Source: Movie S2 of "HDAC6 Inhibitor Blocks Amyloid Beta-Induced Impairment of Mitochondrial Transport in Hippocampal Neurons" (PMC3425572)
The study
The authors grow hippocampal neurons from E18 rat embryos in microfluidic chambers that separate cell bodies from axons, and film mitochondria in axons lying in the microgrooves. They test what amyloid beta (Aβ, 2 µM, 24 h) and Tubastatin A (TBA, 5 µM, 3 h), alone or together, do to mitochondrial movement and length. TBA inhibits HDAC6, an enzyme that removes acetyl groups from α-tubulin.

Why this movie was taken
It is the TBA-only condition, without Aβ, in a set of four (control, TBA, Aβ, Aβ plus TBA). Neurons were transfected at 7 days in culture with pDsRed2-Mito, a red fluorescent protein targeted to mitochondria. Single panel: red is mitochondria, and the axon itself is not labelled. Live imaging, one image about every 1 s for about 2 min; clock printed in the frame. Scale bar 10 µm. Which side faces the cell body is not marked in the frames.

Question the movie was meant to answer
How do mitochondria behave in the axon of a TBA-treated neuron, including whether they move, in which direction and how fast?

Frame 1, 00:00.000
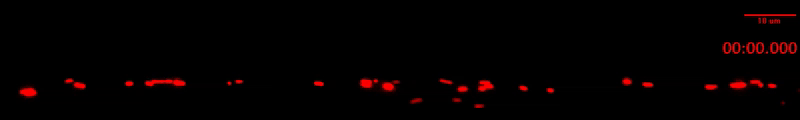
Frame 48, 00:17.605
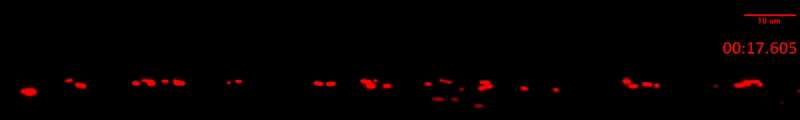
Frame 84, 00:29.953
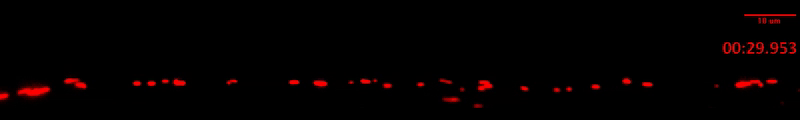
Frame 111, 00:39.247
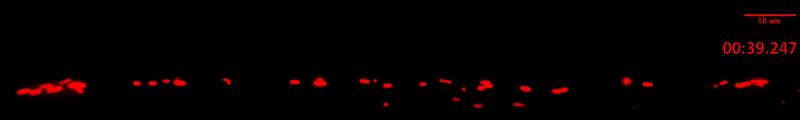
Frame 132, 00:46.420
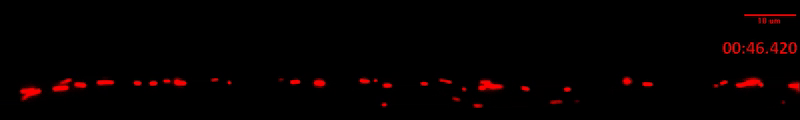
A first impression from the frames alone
A nominally parked small mitochondrion creeps steadily rightward, far slower than motor runs. Seen: this small body shifts right by about 1.5 µm over the first 30 s. After small leftward bodies overlap it (about 29–43 s), a similar body continues rightward by roughly 2–2.5 µm between about 45 and 97 s. Each segment averages about 0.05 µm/s, some 20–40 times slower than the runs in the notes. The parked pair to its right barely moves, and its nearest left neighbour stays put for most of the same time, so stage drift or uniform axon stretch is unlikely. The notes divide mitochondria into runners, short-lived creepers and anchored ones, and do not describe this sustained third mode. Inference: a tethered organelle slipping under weak motor bias, movement of its actin or microtubule anchor, or very intermittent short steps; the speed is near that known for slow axonal transport. The identity may have changed during the overlap.

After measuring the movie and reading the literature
"Creeping" mitochondrion really moves in pauses and steps
A small, apparently parked mitochondrion does shift along a nerve fibre over about 90 seconds, but in short hops between pauses rather than a steady creep, and its identity is uncertain after others pass over it.

The strongest claim I keep is narrow: in one axon, both tracked segments (2 of 2) of a seemingly parked mitochondrion are displaced, and neither moves at a steady speed. Three needed tests failed or could not be run: identity through the overlap is undecided, directional bias is not established, and no marker of motor, tether or cytoskeleton exists.

The first reader saw a steady rightward creep of about 0.05 µm/s. With repeated frames removed, the body gains 0.61 µm in the first 27 s (half the claim) and a body gains 1.76 µm between 43 and 95 s. Stage drift is excluded: mitochondria on both sides (x 445, x 647) move 0.09 µm or less. Not all neighbours are parked, however. The left member of the 'parked pair' reads 0.92 µm leftward during the second segment, and the left neighbour shifts 0.2 µm early and hops later.

The movement comes in bursts. In the second segment the body stays put for 10 s, hops 0.5 µm, nearly stops, slips back 0.4 µm, moves at 0.14 µm/s for about 8 s, and slows. Steady drift never reproduced this in 5,000 simulations; truly steady synthetic tracks were wrongly rejected in only 3%. The reader named such steps as refutation. Against my reading, the last 15 s still drift at 0.026 µm/s, and the hops are slow for motor runs. A driftless walk matches the net shift in 3-18% of runs.

Two leftward bodies merge with the resident at frames 92-119; the survivor is brighter and 1.7 µm to the right. Saturation forbids matching by intensity.

By one criterion, 7 of 38 tracks here and 3 of 21 in the Aβ movie move this slowly, against 0 of 15 in control and 0 of 17 in Aβ plus Tubastatin A. So it repeats in 1 of 3 other movies, and one axon per condition allows no drug claim. All 10 deviate from steady drift; one of them does not by the largest-move test.

The likeliest cause, inferred and untested, is a mostly paused mitochondrion making short intermittent steps. All four source figures were viewed. No slow class was found; the paper's 0.0019 µm/s cut-off would call this body motile, and Fig. 3A contains unremarked wavy traces. The nearest paper, PMC5084152, already describes dynamic pauses and slow running averages in microfluidic cultures; PMC6579510 describes slow states between pauses. What remains new is only another example under Tubastatin A. A sustained third mode is not supported.

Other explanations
1. Undirected jiggling with a chance net shift: about 10%. Not excluded (random-walk P 0.03-0.18).
2. Stick-slip of a tethered organelle under motor bias: about 10%. Compatible with hops; smooth slipping is rejected. No tether label, so cannot be run here.
3. Bulk flow or moving anchor: about 4%. x 445 and x 647 stay still and x 626 goes the other way; reported bulk flow is about 18 µm/h, 0.005 µm/s, about 8 times slower. Local anchor movement cannot be tested.
4. Stage drift or repeated frames: about 1%. Excluded by the same references and by removal of repeats.
Separate question: identity swap at 29-43 s, about even odds.

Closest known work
Nearest: PMC5084152 (opened, passages). Same: cultured neurons in microfluidic chambers, similar sampling; stationary, dynamic-pause and running states, 0.05 µm/s threshold, running averages of 0.05-1.0 µm/s ascribed to fast switching. Differs: no TBA; this body sits at or just below the threshold. Left as new: nothing beyond one more example under TBA.
PMC6579510 (opened, passages). Same: brief slow states (about 0.45 s, 0.30 µm) between pauses, on the verge of detection at 1-2 Hz; partial tethering is one interpretation. Differs: zebrafish in vivo, nanometre tracking.
PMC5544698 (opened, passages): docked mitochondria carried at about 18 µm/h with the microtubules; coherent and slower.
PMC4865487 (opened, passages): counts 0-0.1 µm/s as 'stop'.

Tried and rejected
Common-mode drift correction was noisy (-1.5 to +0.54 px) because bodies pass over references; uncorrected tracks were used. MSD near (v·tau)^2 at long lags looks ballistic but is expected for a track chosen for net shift. Window counts above 0.03 µm/s (main 9/62, S1 4/42, S3 6/58, S4 1/38) include faster movers, so the stricter a check criterion replaced them. My first draft said parked bodies stayed within a few hundredths of a micrometre; a check shows x 626 and x 523 do not. Intensity matching across the overlap failed. A body 12 px below passes near one hop (about 54 s), outside the tracking window; one coincidence shows no coupling. Reference x 375 gave noisy early fits and no usable late frames. Automatic tracks can jump between passing bodies, so some of the 10 slow tracks may be mixed.
Could not be run: identity test (saturation), syntaphilin/actin/microtubule markers, faster sampling.

